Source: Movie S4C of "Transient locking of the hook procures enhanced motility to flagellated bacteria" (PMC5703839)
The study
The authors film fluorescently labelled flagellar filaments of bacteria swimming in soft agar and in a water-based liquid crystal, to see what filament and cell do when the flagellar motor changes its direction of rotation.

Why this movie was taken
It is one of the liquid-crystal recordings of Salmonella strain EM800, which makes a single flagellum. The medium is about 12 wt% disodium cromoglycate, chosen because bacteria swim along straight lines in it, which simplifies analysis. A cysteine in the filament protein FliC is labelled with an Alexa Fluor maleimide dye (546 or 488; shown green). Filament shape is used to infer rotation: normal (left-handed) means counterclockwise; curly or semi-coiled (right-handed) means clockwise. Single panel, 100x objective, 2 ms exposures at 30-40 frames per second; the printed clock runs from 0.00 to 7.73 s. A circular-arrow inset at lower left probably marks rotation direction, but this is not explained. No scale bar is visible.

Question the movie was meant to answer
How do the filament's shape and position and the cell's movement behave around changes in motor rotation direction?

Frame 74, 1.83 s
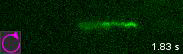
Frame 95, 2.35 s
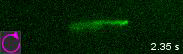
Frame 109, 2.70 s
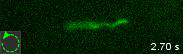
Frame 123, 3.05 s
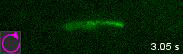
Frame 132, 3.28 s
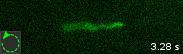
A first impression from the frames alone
The body tilts repeatedly to the same side in later clockwise episodes and realigns in counterclockwise ones. Seen: at 1.98-2.43, 3.05-3.08 and 3.60-4.62 s the leading pole lies off the axis on the same side and the filament base runs along the opposite flank. By 2.70-2.85, 3.28 and 5.08-5.28 s the body is closer to axial. The first clockwise frames (0.65-1.53 s) show little tilt, so the link is incomplete. Known: a torque-balanced cell must counter-rotate, so a side-mounted flagellum should appear on alternating flanks as the body rolls. Inference: a constant flank over about a second suggests that body roll is very slow or restrained by the liquid crystal, or that frame rate aliases it. The switch dependence suggests that the hook takes a different angle under clockwise load.

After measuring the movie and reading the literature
Cell tilt follows slow roll, not motor direction
The swimming bacterium does lean to one side, but the lean appears once, as the flagellum's base moves from one flank to the other, and then stays through both motor directions; this fits a body rolling very slowly in a thick liquid crystal, not a lean set by the motor's direction.

A single-flagellated Salmonella swims left through a liquid crystal while its motor alternates between counterclockwise (CCW) and clockwise (CW). The first reader saw the body lean to one side in later CW episodes, recover in CCW ones, and the filament base stay on one flank, and proposed restrained roll and a CW-specific hook angle.

First, what could not be shown. Nothing on the body marks its roll, the director was not imaged, and a test of whether roll reverses with the motor failed to beat simple alternatives. Roll as the cause is therefore inferred.

What is seen: the lean is real but does not follow the motor. It is near zero or slightly negative until frame 60, rises during one CW bout, and stays above 3 degrees in all 128 frames from 85 to 212, including three CCW bouts. Late means are 7.2 degrees in CW and 6.6 in CCW, against frame noise of 1.2. Windows that reach the filament base do show 1-2 degrees less tilt in CCW; I read this mainly as filament overlap, since the front windows lack it, but a change of about a degree remains possible. As the lean appears, the filament base moves from the lower to the upper flank (r = -0.84). The track slopes only 0.8 degrees, which argues against a tilted path but does not exclude a local bend of the medium.

In 3 of 3 other movies measured, the tilt alternates sides within one unswitched run: S4A at 0.65 Hz in CW, S4B in both states, S3C at about 0.4 Hz in CCW. In both movies with measured CW runs the tilt changes sign within CW, which a fixed CW hook angle cannot give. An off-axis flagellum on a slowly rolling body can. The supplement already assigns a slow oscillation, about 0.4 Hz by my reading of Fig. S3, to body rotation. The slow-roll half of the first reader's inference is supported and in the paper; the hook-angle half is not supported. The text's "always aligned" with the director overlooks these few degrees.

Why does the base stay on one flank after frame 85? Perhaps each switch reverses the roll and the bouts partly cancel. Whole-bout drifts have opposite signs in 9 of 9 bouts for two measures and 8 of 9 for a third, but this weakens when bout edges are trimmed, and shifted labels fit as well. It is a suggestion from one cell; a spot on the body, filmed through many switches, would decide it.

The finding is largely ordinary: the projection of slow body rotation, with an apparent motor dependence that comes mostly from changing filament shape.

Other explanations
1. CW load gives the hook a different angle and so tilts the body (first reader): about 5%. For: tilt rises during a CW bout; longer windows show 1-2 deg more tilt in CW. Against: no tilt in the first CW bout or early in the second; tilt persists through 3 of 3 later CCW bouts; tilt changes sign within CW runs in 2 of 2 movies.

2. Local director bend or position-dependent alignment: about 10%. For: tilt appears once, as the leading pole passes x of about 91 to 75 px. Against: the track over frames 1-212 slopes 0.8 deg while the body tilts about 7; base flank changes too; at nearly the same x (39-44 px) tilt is 6.9 deg in frames 196-212 and -2.3 in 229-258, though there the filament is wrapped over the body, so this is weak. The director was not imaged.

3. Measurement contamination by the filament base: likely explains most of the apparent CW/CCW difference (window-dependent), not the tilt itself.

4. Aliasing of fast roll: under 5%. Slow smooth oscillation appears at about 37 fps (S4A) and 33 fps (S4B, S3C); faster roll was not directly tested.

5. Roll stopped by the liquid crystal: about 5%. Against: oscillation in the same medium in 3 of 3 movies.

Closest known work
PMC5703839 (opened; source), the nearest: Fig. S3 gives slow body rotation in the same medium. Same: slow lateral oscillation, near 0.4 Hz by my reading. Left as new: body tilt alternating with it in three movies, and no clear dependence on motor state in S4C; both are details.
PMC10866024 (opened at passages): bacterial bodies counter-rotate as filaments rotate. Same: the principle. Differs: general review, no liquid crystal.
PMC4686982 (search opening only): precession of flagella during rotation. Differs: the flagellum, not body tilt in a liquid crystal.
PMC6126814 (search opening only): Salmonella hook-length variants with body angular measurements. Differs: hook length and bundle stability.
The authors' 2015 Biophys J paper (cited in the supplement) did not come up in search and was not read.

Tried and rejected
Tilt realigning in CCW: absent in front windows, present at 1-2 deg in windows that reach the filament base. Roll frequency from body-tilt spectra in the main movie: no dominant peak. Reversing-roll model against 24 circularly shifted labels: some shifts do as well. Mirror test at 4 switches in S4A and S4B: both tilt and filament slopes reverse at S4A frame 42; the others are ambiguous or near a turning point. Sign of tilt-to-filament lag as a marker of roll sense: filament lags in both states, uninformative. Same-position test for director bend: sign changes but filament overlaps the body. S2B viewed, not measured.

